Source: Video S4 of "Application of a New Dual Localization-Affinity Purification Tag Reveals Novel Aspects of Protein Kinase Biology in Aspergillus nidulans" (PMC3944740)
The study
The authors tag 17 protein kinases of the filamentous fungus Aspergillus nidulans at their own genes with a combined GFP and S-tag (DLAP), then film where each kinase is in living cells and purify it with its partners.

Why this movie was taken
SepH is a kinase needed for septation (cross-wall formation). A multinucleate germling with no drug treatment is filmed at room temperature by spinning disk confocal microscopy; fluorescence is shown as maximum intensity projections. Top panel: SepH-DLAP alone in inverted greyscale, so darker means more SepH. Middle: SepH-DLAP (green) with GCP3-mCherry (red), a marker of spindle pole bodies (SPBs); the paper uses separation of SPBs to define mitosis. Bottom: DIC of the same cell, with the clock in minutes, running from -19 to 60. Labels S1 and S2, when shown, mark septa. About 80 frames; the exact interval is uncertain (the paper gives 90 s for the related kymographs). No scale bar is visible in the frames seen.

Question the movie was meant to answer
Where is SepH along the germling over time, and how does its position relate to the SPBs, mitosis and septation?

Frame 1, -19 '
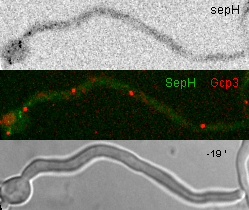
This germling is a single multinucleate cell: a swollen conidium has sent out a long germ tube, and several nuclei share its cytoplasm. Each nucleus carries a spindle pole body (SPB), marked by GCP3, a γ-tubulin complex protein that helps nucleate microtubules. In *A. nidulans*, nuclei typically divide nearly together without the cell dividing. Septation comes later, when an actomyosin ring constricts and wall is laid down behind it at selected sites. SepH is related to fission yeast Cdc7, a kinase of the septation initiation network, which signals from SPBs; in *A. nidulans* SepH acts upstream of actin ring formation itself (work cited in PMC5951981). The movie asks whether SepH visits SPBs, septation sites or both, and when relative to mitosis.

The cell now appears to be in interphase. The GCP3 spots are single and widely spaced along the germ tube and in the conidium, with no separated pairs to indicate spindles. SepH is mostly dispersed through the cytoplasm and is not enriched at the germ-tube SPBs; instead it thins into a pale gap beside several of them, probably where each nucleus excludes the kinase. Its few brighter puncta, in the conidium and near its neck, lie mostly apart from GCP3; they may be vesicles, aggregates or autofluorescence. The diffuse GCP3-channel patch in the conidium is probably vacuolar or autofluorescent. DIC shows no cross-wall along the germ tube, and SepH forms no band there, so septation has not visibly begun.

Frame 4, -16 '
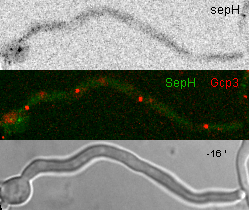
The germling remains in interphase, repositioning its nuclei without dividing them. Each germ-tube SPB stays a single GCP3 spot, with no separated pair to indicate a spindle. All four end slightly nearer the tip, but by different amounts and with some backward steps; the third from the conidium moves farthest, in two forward jumps. Such uneven travel suggests that the nuclei are pulled individually as well as carried by cytoplasmic flow. In *A. nidulans*, microtubules and dynein move nuclei, and SPBs anchor many of those microtubules, so this is a probable mechanism here, though neither is labelled.

SepH remains dispersed in the cytoplasm, with no enrichment at these moving SPBs and no band across the tube. Its bright puncta in the conidium shift and regroup within a minute or so, independently of the SPBs. That favours mobile vesicles or vacuolar material over a fixed SPB-bound pool, though autofluorescence remains possible. DIC still shows no septum.

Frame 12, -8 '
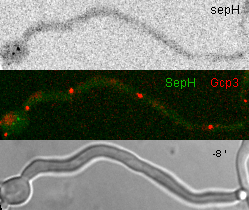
The germling is still in interphase, and its nuclei are now shuffling in opposite directions rather than advancing together. The SPB nearest the conidium slips back toward the neck and returns; the second retreats toward the conidium, mostly in the last few minutes; the third wavers with little net change; and the one nearest the tip advances until about -11 min, then eases back. Bulk cytoplasmic flow alone would not readily produce this, so it strengthens the case for nuclei being pulled individually, probably by microtubule motors. The third SPB looks slightly elongated at -8 min, but a single frame cannot distinguish early separation from movement during imaging, and no SPB has clearly split.

SepH remains cytoplasmic, without accumulating at germ-tube SPBs or forming a band. Its puncta briefly appear in the basal germ tube around -12 to -9 min, away from the SPBs, which fits mobile vesicles or aggregates better than a septation site. DIC shows no septum.

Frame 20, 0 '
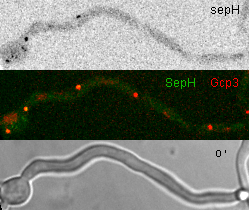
SepH has now moved onto spindle pole bodies, its first clear change of location and probably a sign that the germling is entering mitosis. At 0 min, SepH forms bright spots coinciding with GCP3 in the conidium, at the neck and at the next SPB along the tube, while the two SPBs nearer the tip still lack it. Loading builds over about two minutes: weak label already overlaps the neck SPB, and briefly the conidial one, at -2 min, before all three become bright. The bright off-SPB puncta in the conidium fade over the same minutes. Bleed-through would not spare equally bright GCP3 spots, so this is probably real recruitment. In fission yeast, the GAP that inhibits Spg1 leaves the SPBs in metaphase, letting Cdc7 accumulate there (PMC3708865); a similar docking step is plausible here.

The uneven start could reflect a mitotic signal spreading from the conidial end, or SepH loading that is itself restricted to that end. The pale SepH gaps over the nuclei are starting to fill, which also fits mitotic entry. Every SPB is still single, so recruitment precedes visible separation; the third SPB's elongation at -8 min was not lasting separation. SepH forms no band, and DIC shows no septum.

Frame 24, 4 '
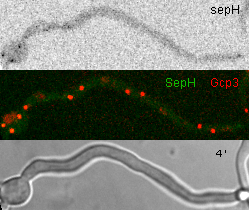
The germling has entered mitosis, with all five nuclei building spindles almost in step. By 1 min each SPB has become a close GCP3 doublet or an elongated spot, and by 4 min there are five well-separated pairs. The sister SPBs are probably being pushed apart by motors sliding spindle microtubules, which are unlabelled. The pale gaps where interphase nuclei excluded SepH have filled by about 1 min, as expected if nuclear pores open: *A. nidulans* has a semi-open mitosis with partial pore disassembly (PMC4492595).

SepH's first visit is brief. At 1 min it marks the conidial and neck pairs, and more weakly the next SPB along the tube. It fades first in the tube, while both conidial SPBs stay bright at 2 min; it is weakest everywhere at 3 min, and by 4 min modest spots are back at some conidial and neck SPBs. GCP3 and dispersed SepH persist, so bleaching is unlikely; release from SPBs is more plausible.

The two SPBs nearest the tip separate equally well without visible SepH, and the third germ-tube pair initially leads. This weakens my earlier idea of a mitotic signal spreading from the conidial end: the unevenness lies in SepH recruitment, not mitotic entry. Strong SepH loading therefore seems unnecessary for spindle formation. No SepH band or septum is visible yet.

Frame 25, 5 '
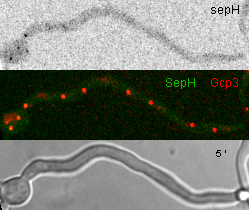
The three mitotic nuclei along the germ tube are lengthening their spindles rapidly, probably in anaphase B, when sister SPBs move apart and carry the chromosome sets with them. Each of these GCP3 pairs widens by roughly half in about a minute. The conidial-side pole does most of the moving in the second and fourth pairs, while the tip-side pole does in the third. That is probably spindle sliding combined with outside pulling on one pole. The neck pair lengthens less, and the conidial pair looks shorter, most simply because its spindle is tilting or turning in the rounded cell, which the projection flattens.

SepH has not left the conidial-end SPBs for good. The tube-side neck SPB, nearly unmarked at 4 min, now carries a strong SepH spot, while its sister's is weaker. This could be renewed, asymmetric loading, as with fission yeast Cdc7 in anaphase, but one frame may be flicker. The third and fourth pairs remain without clear SepH, and neither a SepH band nor a septum has appeared.

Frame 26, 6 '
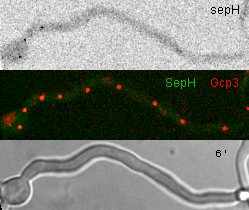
All five nuclei are now well into anaphase B, as the conidial and neck spindles join the lengthening already under way in the tube. The GCP3 pair nearest the tip nearly doubles its separation in about a minute, with both poles moving. The third germ-tube pair now lengthens mostly from its conidial side, the reverse of the minute before, while the second extends about equally at both ends; outward pulling therefore switches between poles. The neck spindle lengthens by more than half and shifts into the germ tube, probably because astral microtubules pull on its leading SPB. The conidial pair widens again, which fits my view that it was only tilted.

SepH's return is sustained: it remains on both neck SPBs and one conidial SPB, following them as they move. Both neck sisters are now clearly marked, so the earlier asymmetry was probably temporary; in the conidium, only one sister is clearly labelled. The second germ-tube pair carries only weak label and the two pairs nearest the tip none that is convincing, so loading is graded down the tube. All these spindles elongate well, so strong SepH loading seems unnecessary for anaphase too. No SepH band or septum is visible.

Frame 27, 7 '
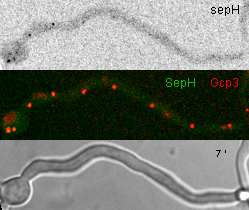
The germling is in late anaphase or leaving mitosis, with its daughter SPBs spreading along the tube. The neck pair widens by about a fifth and moves tipward, its tube-side SPB going farther, consistent with outward pulling plus spindle elongation. Farther along, SPBs have shifted too much to match sisters confidently. The dim GCP3-channel spot beside the SPB nearest the tip sits where a diffuse patch lay between 1 and 5 min, so it is probably that patch and not a second pole. The diffuse patches barely move, arguing against bulk flow.

SepH stays on both neck SPBs and now marks both conidial SPBs, one more strongly, so labelling there is no longer confined to one sister. The conidial SPBs sit closer together, through tilting or real approach. The next SPB along the tube keeps a faint SepH spot, in line with the weak label its pair has carried since about 3 min, while SPBs nearer the tip have none that is convincing. SepH recruitment in mitosis thus falls off with distance from the conidium instead of stopping sharply. No SepH band or septum is visible, so septation has not visibly begun.

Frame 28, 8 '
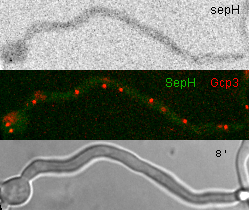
The neck nucleus has dropped SepH from its SPBs as mitosis ends, making this second visit short as well. Both neck SPBs carried strong SepH at 7 min, but now no germ-tube GCP3 spot has any clear SepH. GCP3 stays sharp and cytoplasmic SepH persists, so release is more likely than bleaching or lost focus, though one frame cannot exclude flicker. Only one conidial SPB still holds SepH, resembling fission yeast Cdc7, which stays on one pole late in mitosis (PMC3708865). The weak label on the next tube SPB has gone too.

The SPBs are also redistributing: the conidial pair has turned, basal tube SPBs appear to move tipward and distal ones back. Such opposed travel suggests that microtubule motors are spacing separate daughter nuclei, but the steps are too large to match sisters. No SepH band or septum is visible, so SepH release precedes visible septation.

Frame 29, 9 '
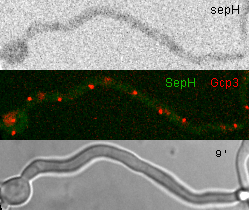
The germling has now cleared SepH from every SPB it shows: the last holder, a conidial SPB, loses its spot between 8 and 9 min while its GCP3 stays bright. Cytoplasmic SepH remains, so the kinase has probably been released as mitosis ends rather than lost, though one frame could still be a lapse. The lingering label on one conidial SPB was therefore brief, which limits the comparison with fission yeast Cdc7.

The daughter nuclei keep redistributing. If nearest SPBs are matched, those in the basal tube slip back toward the conidium while most distal ones advance. The closest two in mid-tube more than double their separation, probably through microtubule forces spacing the nuclei. The SPB nearest the tip leaves the diffuse GCP3-channel patch behind, which confirms that the patch is not a pole.

No SepH band or convincing septum is visible, so SepH's departure from SPBs precedes visible septation.

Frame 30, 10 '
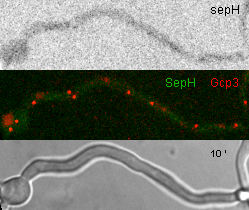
The germling stays in a SepH-free, post-mitotic state while its daughter nuclei keep moving. No SPB carries a convincing SepH spot; a faint speck at one conidial SPB is no stronger than the noise. GCP3 spots stay sharp and cytoplasmic SepH persists, which supports release at the end of mitosis over a one-frame lapse.

By nearest matching, the second and third SPBs in the tube converge from well apart to almost side by side, one moving tipward and the other back. They resemble a newly split pair, but the number of clear SPBs has not risen, so two nuclei have probably met rather than one entering mitosis. Farther along, two SPBs slip back while the next advances. These reversals fit individual pulling by microtubule motors, and weaken my idea of steady spacing: the nuclei are still jostling.

No SepH band or septum is visible, so any septation response is still to come.

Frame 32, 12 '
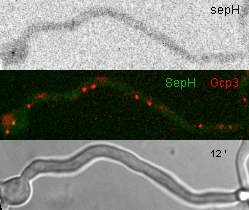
One conidial nucleus has regained SepH at its SPB, so the kinase's departure was not final, as my 9 min note implied. No SPB carries a clear spot at 11 min, but by 12 min a compact one coincides with the conidial GCP3 spot nearer the neck, while its neighbour has none. This could be renewed one-sided docking, reminiscent of late-mitotic Cdc7 in fission yeast, but it rests on a single frame. The two SPBs nearly touch at 11 min and then part; this looks like nuclear movement, not a new spindle.

In the tube, the two SPBs that met now travel tipward together, widening only slightly, so their nuclei may be pulled jointly or be loosely tethered. The basal SPB meanwhile slips toward the conidium, again favouring local microtubule forces over bulk flow.

SepH looks slightly denser across the tube at its first bend, just behind that travelling pair. It might be an incipient septation site, but it is barely above the noise, and DIC shows no septum.

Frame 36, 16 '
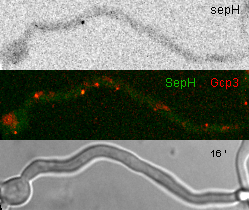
SepH has begun a further round of SPB docking after mitosis, and it now comes and goes nucleus by nucleus. In the conidium, strong label passes from one SPB at 12 min to its neighbour at 13 min. Both carry it at 14 min, one only faintly at 15 min, and neither clearly at 16 min. This confirms the return seen at 12 min, but weakens my idea of stable one-sided docking. The neck SPB is also marked at 14 min. By 16 min the brightest spot lies on the next SPB along the tube, with a weaker one on the neck SPB. SepH is probably exchanging rapidly with the cytoplasm, and local activation could make nuclei load out of step.

The pale SepH gaps beside tube SPBs, lost during mitosis, are back by about 12 to 14 min, so the daughter nuclei probably have closed pores and exclude the kinase again. This docking therefore belongs to the next interphase rather than to a lingering mitosis.

That bright SPB has hardly moved since 12 min while its companion drifts tipward, so the two were not firmly tethered. The next nucleus jumps back toward the conidium between 14 and 15 min, suggesting active pulling. The slight SepH density at the first bend has not become a band, and DIC shows no septum.

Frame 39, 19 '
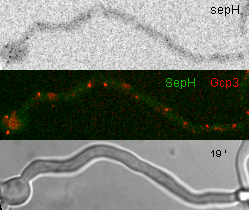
SepH is thinning on the tube SPBs again, one nucleus at a time, as this second docking phase subsides or pauses. The strong spot on the second tube SPB fades step by step from 16 min and is only a weak trace by 19 min; the neck SPB keeps a weak, fairly steady label throughout. One conidial SPB gains a bright spot at 17 min and loses it by 18 min, strengthening the case for rapid, unsynchronised exchange with the cytoplasm. At 19 min, weak specks lie at the conidial SPBs, but similar puncta in the conidium and just outside its neck lie off GCP3, so they are not convincing docking. SPBs farther along stay close to background.

About ten SPBs are now distinguishable, two in the conidium and eight in the tube, as expected from five completed mitoses. That passes the eight-nucleus stage after which a germling normally makes its first septum (PMC3281053). Several mid-tube SPBs have moved tipward while those at the base barely shift, leaving the distal ones more evenly spread. That partly revives my spacing idea, probably through microtubule forces.

There is still no SepH band, and DIC shows no convincing septum.

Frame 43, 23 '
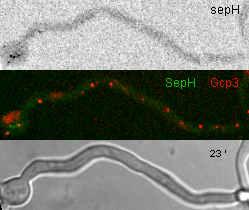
SepH is still visiting basal SPBs, so the dimming I described at 19 min was a lull rather than the end of this docking phase. The neck SPB brightens at 20 min and keeps a weaker match to 23 min, even as it drifts tipward and slips back. The second tube SPB, now nearing the arch, is marked most clearly at 21 min and then weakens. This supports intermittent recruitment from the cytoplasm, still favouring the conidial end.

In the conidium, SepH gathers into bright puncta from 21 min, forming a short row by 23 min. Only one end meets a GCP3 spot; the rest lie off the SPBs, so they are probably vesicles, aggregates or vacuolar material rather than purely docked kinase.

Near the distal bend, cytoplasmic SepH is interrupted beside a GCP3 spot at both 19 and 23 min, like the interphase gaps seen before mitosis and probably where a nucleus excludes the kinase. No SepH band or convincing DIC septum has appeared.

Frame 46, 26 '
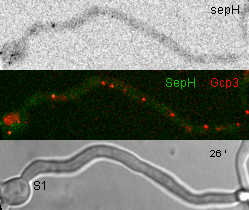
The germling is now building its first septum: the authors' S1 label appears beside the conidial neck at 26 min, a common place for the first *A. nidulans* septum. DIC shows a faint line crossing the neck in about the same minutes, where the neck looked open at 16 min, so wall is probably already going down. In *A. nidulans*, myosin II gathers at the site before a septum can be seen in transmitted light (PMC3281053), so ring assembly, unlabelled here, probably began earlier. SepH forms no clear band there. My earlier candidate, the first bend, is less likely.

The neck SPB, the closest tube SPB to S1, carries SepH strongly from 24 to 26 min, a steadier hold than the earlier flickering visits. It could be a local source of septation signalling, but it travels tipward, away from S1, so it probably does not act by contact. The next SPB also advances, closing on a nearly stationary neighbour, which again suggests individual pulling; both show at most weak SepH.

In the conidium, the SepH row breaks up; one punctum meets an SPB at 24 min and a weaker one the other at 26 min, so docking there remains intermittent.

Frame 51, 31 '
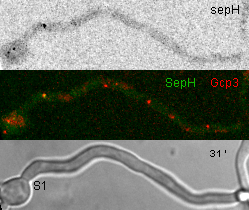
The germling is still recruiting SepH intermittently at its basal SPBs while S1 forms, with no visible SepH band at S1 five minutes after the label appeared. DIC now resolves a thin line across the neck, which persists from about 28 min, though it cannot show whether the septum has closed. The neck SPB keeps its strong spot to 28 min, weakens at 29 to 30 min, then brightens again by 31 min. The steady hold I described at 26 min was therefore another phase of waxing and waning, probably rapid binding and release. A SepH punctum beside this SPB at 30 min might be a mobile particle or kinase just released.

This SPB also reverses, slipping back toward the conidium with one brief rebound and leaving the nearby diffuse GCP3-channel patch behind, so the nucleus is probably being pulled rather than carried by flow. In the conidium, one SPB carries strong SepH at 28 and 29 min; weaker label follows at 30 to 31 min, less surely matched because the diffuse patch overlaps it.

The SPBs at the arch carry only traces of SepH, and those beyond it none above background, so docking falls off along the tube.

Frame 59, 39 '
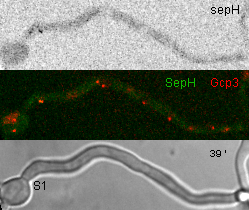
SepH docking has become lopsided across S1: the conidial SPBs have lost the kinase, while the neck SPB just on the tube side keeps recruiting it. One conidial SPB still carries bright SepH at 32 and 33 min, but at 34 min it goes dark and neither conidial SPB regains label by 39 min. The bright off-SPB puncta leave the conidium at the same moment, so its whole punctate pool disperses together. Dispersed SepH remains there, so release is more likely than depletion or bleaching, and this lasts longer than the earlier one-minute lapses. DIC now shows a persistent line across the neck at S1, so the conidium may have become a separate signalling state; closure itself cannot be seen, and *A. nidulans* septa usually keep a pore (PMC8809332).

The neck SPB's label is displaced or weak at 32 to 34 min, perhaps partly because it moved between channels, then returns strongly and holds from 35 to 39 min. Off-SPB SepH puncta also persist around it. This nucleus wavers back and forth near the neck, so the tipward drift I noted at 26 min was not a lasting departure from S1. The two SPBs at the arch retreat and draw together, with at most a trace of SepH. No SepH band has formed at S1.

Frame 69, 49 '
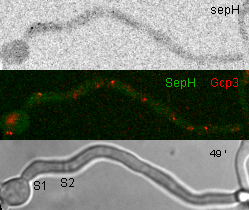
The germling is building a second cross-wall, S2, in the germ tube. A DIC line spanning the tube emerges at about 41 to 44 min, as the label appears, and then darkens. S1 and S2 now bracket a short basal segment containing one visible SPB, the neck SPB, which is also the only one clearly recruiting SepH.

That SPB carries its strongest sustained SepH from 40 to 45 min. At 46 min the brightest SepH lies beside it; the SPB is bright again at 47 min, and by 48 to 49 min only weak label remains. Docking thus peaks as S2 appears, which fits septation signalling but does not prove it. Bright SepH puncta off the SPB cluster in the same segment; they may be released kinase or vesicles. Conidial SPBs, close together by the end, and SPBs beyond S2 stay near background.

No SepH band forms at S2, so the kinase may act there transiently or from a distance. From about 44 min cytoplasmic SepH instead steps down at S2: the S1 side grows denser while the tube beyond does not. This fits a closing septum that slows exchange, although the diffuse patch just past S2 deepens the step.

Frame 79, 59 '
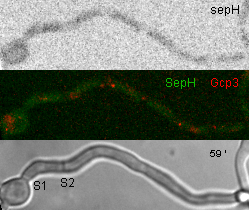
The germling now appears to be finishing this round of septation, and SepH returns to the cytoplasm. The neck SPB, the last regular docking site, carries a SepH spot at 52 min but none convincingly from 53 to 59 min, and the bright off-SPB puncta around it vanish at the same time. GCP3 there is still bright to 56 min, so release is likely, whereas its dim, smeared signal by 59 min makes the last frame weaker evidence. S2 persists as a dark line across the tube, consistent with a maturing wall, without a SepH band. Docking thus outlasts S2's appearance by several minutes and then stops, as expected if septation signalling is being shut off.

Dispersed SepH in the segment between S1 and S2 is now about 40% denser than when S1 appeared, and about a quarter denser than in the tube past the diffuse patch beyond S2, where it changes much less. The patch can explain the palest stretch but not that difference, so limited exchange across S2 is plausible; kinase released from SPB and puncta would add to the rise. Farther along, SepH gaps coincide with SPBs, strengthening the nuclear-exclusion idea. The conidial SPBs separate without SepH, while the two arch SPBs draw together, probably through continued nuclear movement rather than new mitosis.

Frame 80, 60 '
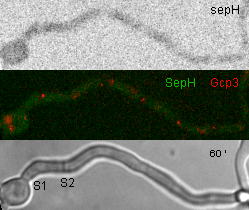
The germling ends the movie after septation with SepH dispersed and no SPB visibly recruiting it. The neck SPB, blurred at 59 min, is again a sharp GCP3 spot at 60 min and still has no SepH partner. This removes my doubt about the previous frame and supports real release, probably as septation signalling shuts down. The two conidial SPBs, now well apart, also lack SepH, as do the distal ones, whose small shifts suggest that the interphase nuclei are only jostling.

S2 remains a clear cross-wall in DIC without a SepH band, and S1 a thinner line across the neck. Cytoplasmic SepH is still denser between the two septa than just beyond S2, within the scatter of the preceding minutes, so the basal segment remains partly distinct.

Across the movie, SepH visits some SPBs around mitosis, then recurs mainly at basal ones near the septation sites. Brief or faint SepH at the septa themselves cannot be excluded.

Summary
This germling is one cell with several nuclei. It divides its nuclei first and builds cross-walls later, while SepH moves between the cytoplasm and SPBs. From -19 to about -3 min it is in interphase: five single SPBs shift individually, and SepH is mostly dispersed and excluded from nuclei. Weak SepH reaches conidial-end SPBs at -2 min and is bright by 0 min. By 1 min all five SPBs begin separating and the nuclear gaps in SepH fill, as expected for the semi-open mitosis of *A. nidulans* (PMC4492595). From 5 to 7 min the spindles elongate. Docked SepH dips at about 3 min, returns at 4 to 7 min, and has left by 9 to 10 min.

From about 12 min, as nuclei exclude SepH again, it docks once more, intermittently and out of step, mainly on conidial and basal tube SPBs. S1 is labelled at 26 min, as a DIC line emerges across the neck. The conidial SPBs lose SepH at 34 min, leaving the neck SPB as the main docking site. It lies between S1 and S2, and its label peaks at about 40 to 47 min, as S2 appears in DIC (labelled at 44 min). Docking ends after about 52 min, and by 60 min SepH is dispersed. Known septation networks suggest that docked SepH signals for septum building; this movie does not test that.

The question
The movie answers most of this for one cell. SepH is mainly cytoplasmic and visits SPBs in two phases: around mitosis (about -2 to 8 min, with a dip at 3 min) and during septation (about 12 to 52 min). In both, docking is graded along the germling. In mitosis it is strong on conidial and neck pairs, weak on the next pair and undetectable or nearly so on the two pairs nearest the tip. Those distal SPBs still separate on time, so strong loading seems unnecessary for spindle formation or elongation. After mitosis the same gradient runs from the basal SPBs to the arch and fades beyond it. Its conidial end is lost once S1 is visible, so the remaining peak lies between S1 and S2. The 5 and 26 min frames show docking; -19, 10 and 60 min show germ-tube SPBs without it. This links docked SepH to septation in time and place without proving cause. I found no SepH band at S1 or S2, though weak or brief signal could be missed.

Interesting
1. SepH favours basal SPBs although all five nuclei divide nearly together. Nuclei near future septation sites may be locally licensed, or SPBs may differ in age. I am fairly sure of the gradient, but this is one cell. Many germlings could be filmed with septation sites mapped and SPB age marked.

2. Post-mitotic docking flickers, and neighbouring SPBs load out of step (12 to 31 min). This could reflect rapid exchange under local control by each nucleus. I am moderately sure; focus and movement between channels could add flicker. Photobleaching recovery at single SPBs and faster imaging would test it.

3. The conidium loses docked SepH and all its bright puncta within a minute at 34 min, while the neck SPB keeps recruiting to about 52 min. After S2 appears, dispersed SepH between the septa becomes about a quarter denser than in the tube beyond the diffuse patch past S2. Both fit septa that separate signalling states, but closure is unseen, and released kinase could raise the level locally. A ring marker, a photoactivatable cytoplasmic protein to test exchange across S1 and S2, and blocked septation would help distinguish them.

